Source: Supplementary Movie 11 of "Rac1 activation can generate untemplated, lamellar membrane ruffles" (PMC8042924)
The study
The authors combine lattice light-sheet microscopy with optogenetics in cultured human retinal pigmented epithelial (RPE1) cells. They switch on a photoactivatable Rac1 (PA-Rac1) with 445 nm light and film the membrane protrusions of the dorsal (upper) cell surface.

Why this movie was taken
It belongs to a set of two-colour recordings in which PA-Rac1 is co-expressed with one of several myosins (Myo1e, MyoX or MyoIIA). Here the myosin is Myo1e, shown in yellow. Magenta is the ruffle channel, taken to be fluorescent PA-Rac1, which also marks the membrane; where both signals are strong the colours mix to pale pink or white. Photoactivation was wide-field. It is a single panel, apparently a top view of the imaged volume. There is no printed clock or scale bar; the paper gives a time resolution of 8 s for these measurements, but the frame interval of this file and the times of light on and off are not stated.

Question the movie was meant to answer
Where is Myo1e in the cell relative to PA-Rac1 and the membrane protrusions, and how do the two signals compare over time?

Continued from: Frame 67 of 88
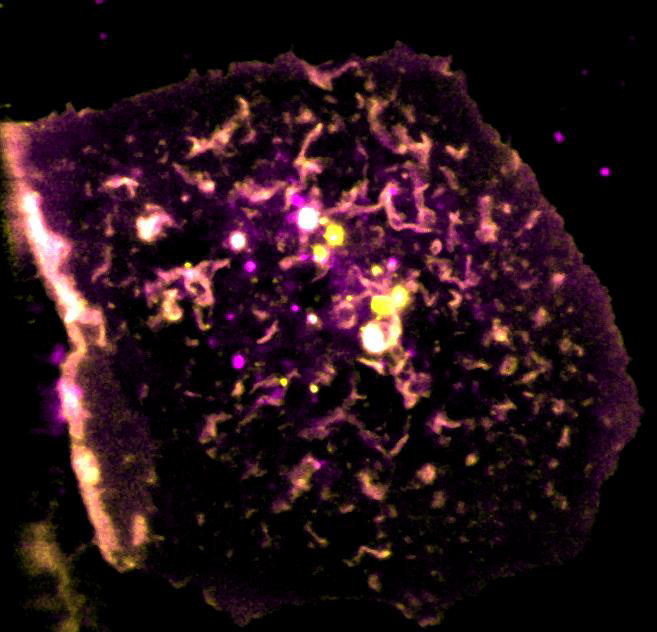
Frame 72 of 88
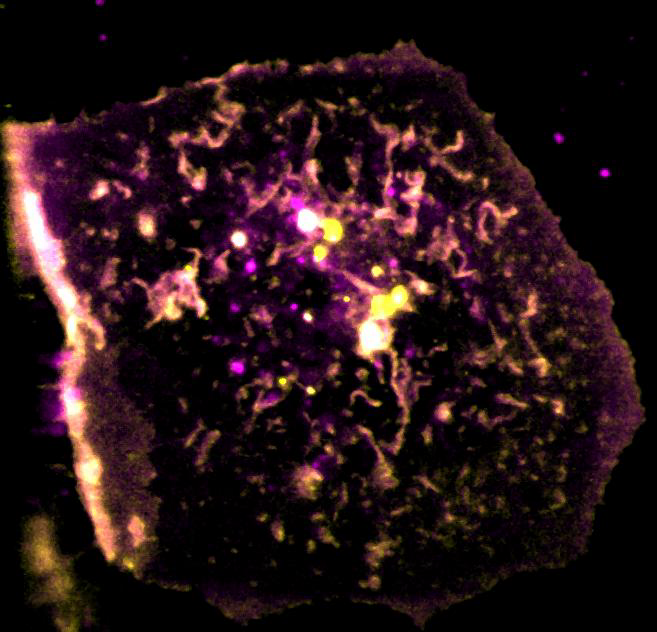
The cell is still assembling long folds by joining ridges, while cup-like folds open or collapse unsealed. Right of the upper clumps, the U loses its walls within about two frames and becomes a thick, crinkled ridge, probably because actin support is lost unevenly. Nearer those clumps, a new bowed ridge rises opposite an upright one; they frame an oval pocket for about two frames, then the new wall shortens. Below the lower clumps, separate ridges join into a long, branching strand. Left of the clumps, the dense body finally narrows and dims, so collapsed ruffle membrane is being cleared or spread out. Both proteins follow these changes without a visible lag.

The V-shaped fold at the upper margin flattens against the edge rather than moving inward, and a rim then strengthens farther left, another sign that edge folds need not become dorsal ruffles.

Between the upper clump rich in both proteins and the neighbouring Myo1e-rich body, a small Myo1e-rich piece joins the latter as a neck. The bodies touch and deform; neither fusion nor exchange of content can be told from a top view.

The coarsening I noted at lower right is not sustained: patches there become finer, while longer ridges form above.

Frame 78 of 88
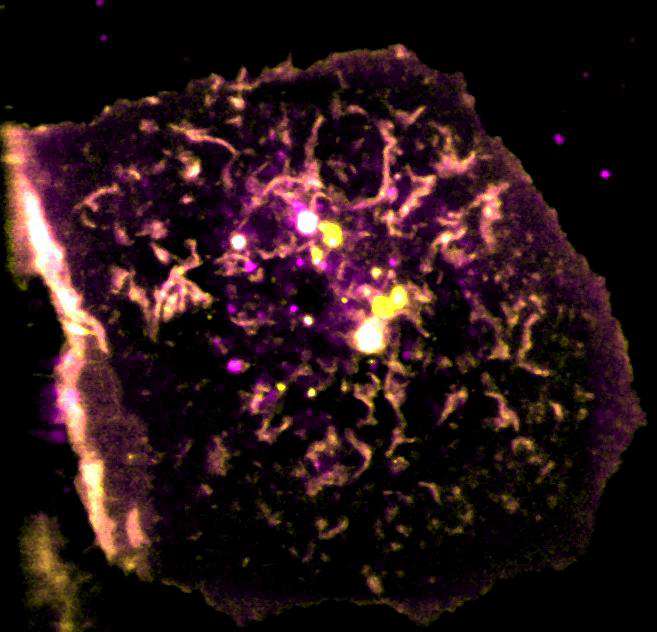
The cell is now drawing dorsal ridges into long, curved walls around the upper clumps. The upright ridge on their right grows a foot sideways from its base within about three frames, making an L and then a smooth J. With the ridge on the other side it partly frames a pocket that stays open. Left of the clumps, a straight ridge bends into a low arch. Sideways actin assembly probably extends these folds, and both proteins follow them without a visible lag.

Elsewhere actin support is probably lost: the ridge linking the two clump groups fades, and the long strand below them breaks up. Farther down, a patch opens into a ragged loop around PA-Rac1-rich membrane, but does not seal.

The upper left rim brightens, then breaks into spiky folds, while the right lamella stays flat and moves little, so edge folding is local. Behind its border that lamella is PA-Rac1-dominated, but a thin line of Myo1e marks the outermost edge. In other cells Myo1e localises to the tips of active lamellipodia, where actin polymerises (PMC3863413), so this line is probably the same pool. Short ridges lengthen again at lower right, making that coarsening fluctuating rather than simply lost. The Myo1e-rich bodies barely move.

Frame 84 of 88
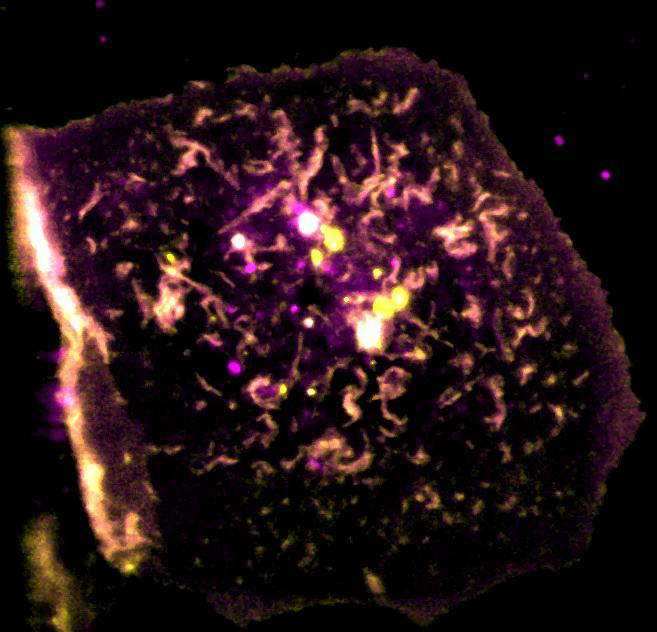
The cell is dismantling its long curved walls into thinner, separate ridges. Right of the upper clumps, the J-shaped ridge loses its smooth foot and thickens into a wedge within about three frames, then forks and splits into thin, crossing ridges. The pocket it partly framed therefore breaks up unsealed, probably as actin support fails unevenly along the wall. Left of it, the low arch straightens into a slanting ridge. A ridge also lengthens outward from the lower clumps for about two frames, then breaks into short pieces.

Farther down, the ragged loop rounds into a ring but flattens into a curled band without visible uptake. Below the lower clumps, two smaller rings form, one around PA-Rac1-rich membrane, and remain possible cups. Both proteins line these folds without a visible lag.

The upper left spiky folds give way to flat, PA-Rac1-dominated lamella. The small Myo1e-rich punctum that has long sat at the left ruffle moves along it as the ruffle reshapes, so it is probably a vesicle or aggregate tethered to, or caught beneath, that fold.

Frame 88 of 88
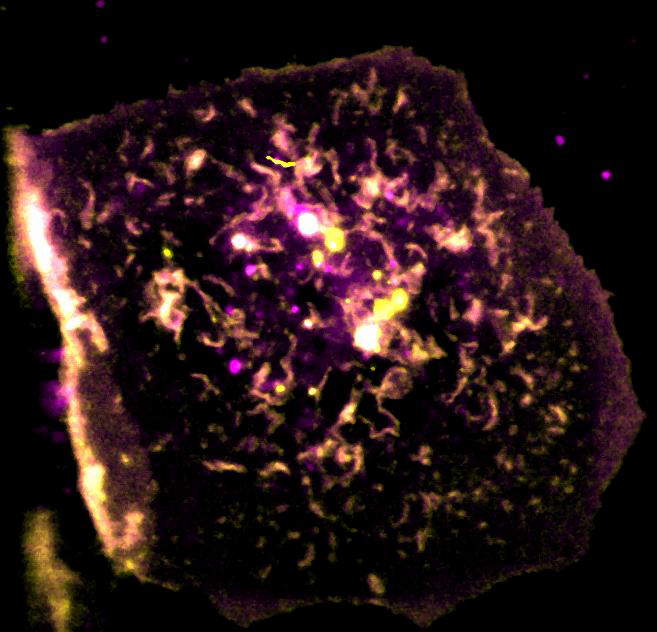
The cell ends the movie still remodelling its dorsal ruffles. Above the upper clumps, the upright ridge bends, buckles into a small loop and becomes a compact patch within about three frames, while the slanting ridge beside it thins and curves. Their actin support is probably failing unevenly. Meanwhile a pointed ruffle spreads from the lower clumps. Both proteins follow these changes without a visible lag.

Of the two possible cups below, one loses its enclosed PA-Rac1-rich membrane and opens into branches. The other fills into a rounded patch, which could be sealing or collapse. Farther down, the curled band rounds up again around a spot, without proven uptake.

A thin, Myo1e-only thread appears in the last frame alone. A similar one-frame thread crossed the medium outside the cell at frame 69 in the PA-Rac1 channel, so drifting material is as likely as a tubule. The upper right edge becomes stepped without folding.

Overall, Myo1e accompanies PA-Rac1 in folds, also lines the outermost edge of lamella that is otherwise PA-Rac1-dominated, is nearly absent from the one convincing vesicle, and has a separate internal pool. Light dependence remains untested here.

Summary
Active Rac1 is known to drive branched actin assembly through WAVE and Arp2/3, which lifts membrane into ruffles; Myo1e could link that membrane to the actin. Assuming 8 s per frame, the movie lasts about 11.6 min. From the start, this cell continually remodels short dorsal ridges, which join, branch, curl into rings and mostly break up within about 2–5 frames (16–40 s). Ridge coverage falls by a third or more over the first 1.5–2 min, stays low, and rises again from about frame 33 (4.3 min). Some ruffles instead collapse into dense bodies lasting about ten frames or more, one of which loosens and condenses again (frames 15–43; another at 56–74). One C-shaped ruffle (frames 12–15) leaves a round, PA-Rac1-lined vesicle followed to about frame 23; the other rings show no clear uptake.

At the margin, flat lamella spreads, lifts into a rim and is often carried inward while new lamella forms outside; around frame 43 (5.6 min) a shed upper rim becomes dorsal ruffles. Some rims simply flatten. Edge movement roughly halves between the first 6 min and the last 2 min. Large Myo1e-rich central bodies mostly stay put, but one divides and moves at frame 20 (2.5 min), then returns at once.

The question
The movie answers this partly. Myo1e accompanies PA-Rac1 in dorsal ridges, rings and edge folds, and their changes coincide within one frame (8 s). The interior of flat lamella is PA-Rac1-dominated, and Myo1e becomes relatively stronger as it folds (frames 15, 20, 43), but a thin Myo1e line also runs along the outermost free edge, clearest late on (frames 70–86). That agrees with Myo1e at lamellipodial tips in other cells (PMC3863413). The vesicle left by the C-shaped ruffle has PA-Rac1 all round but little Myo1e. Myo1e also has an internal pool with little PA-Rac1.

The Myo1e to PA-Rac1 ratio roughly doubles everywhere by the end, in folds and flat membrane alike. Particles outside the cell in the PA-Rac1 channel dim strongly, so bleaching is the likely cause, not recruitment. Stacked membrane and block-wise display processing prevent a calibrated ratio. Without light timing or a control, the movie cannot show whether photoactivation causes Myo1e recruitment.

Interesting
First, the PA-Rac1-lined, Myo1e-poor vesicle (frames 14–23) suggests that Myo1e stays on the actin-rich fold and is left behind, or lost, when a cup closes. Confidence is moderate for a vesicle and low for a general rule, being one case. In macrophages, persistent Rac1 activation stalls open cups and closure follows Rac1 deactivation (PMC8203412), so timed light with a fluid-phase dye and side views would test it.

Second, edge folds become dorsal ruffles (frames 15, 43, 61), so some dorsal ruffles may be recycled lamellipodia. I am fairly confident of the movement, less so of its cause. Actin and adhesion markers, plus myosin II or Arp2/3 inhibition, would separate adhesion loss, contraction and actin flow.

Third, dorsal ruffling recovers from about frame 33 while the edge quietens only after about frame 49, so the two overlap and need not compete. In companion recordings of this study, long ruffles grow with the light on and dense, bright bodies appear after it goes off, so the dense bodies and the recovery here could reflect light cycles; confidence is low. Timed light and light-insensitive PA-Rac1 would test it.

Fourth, the Myo1e-rich central bodies divide, move, return and touch their neighbours, suggesting a membrane compartment, though overexpressed protein can aggregate. Endosome markers, endogenously tagged Myo1e and nocodazole would test identity and transport.

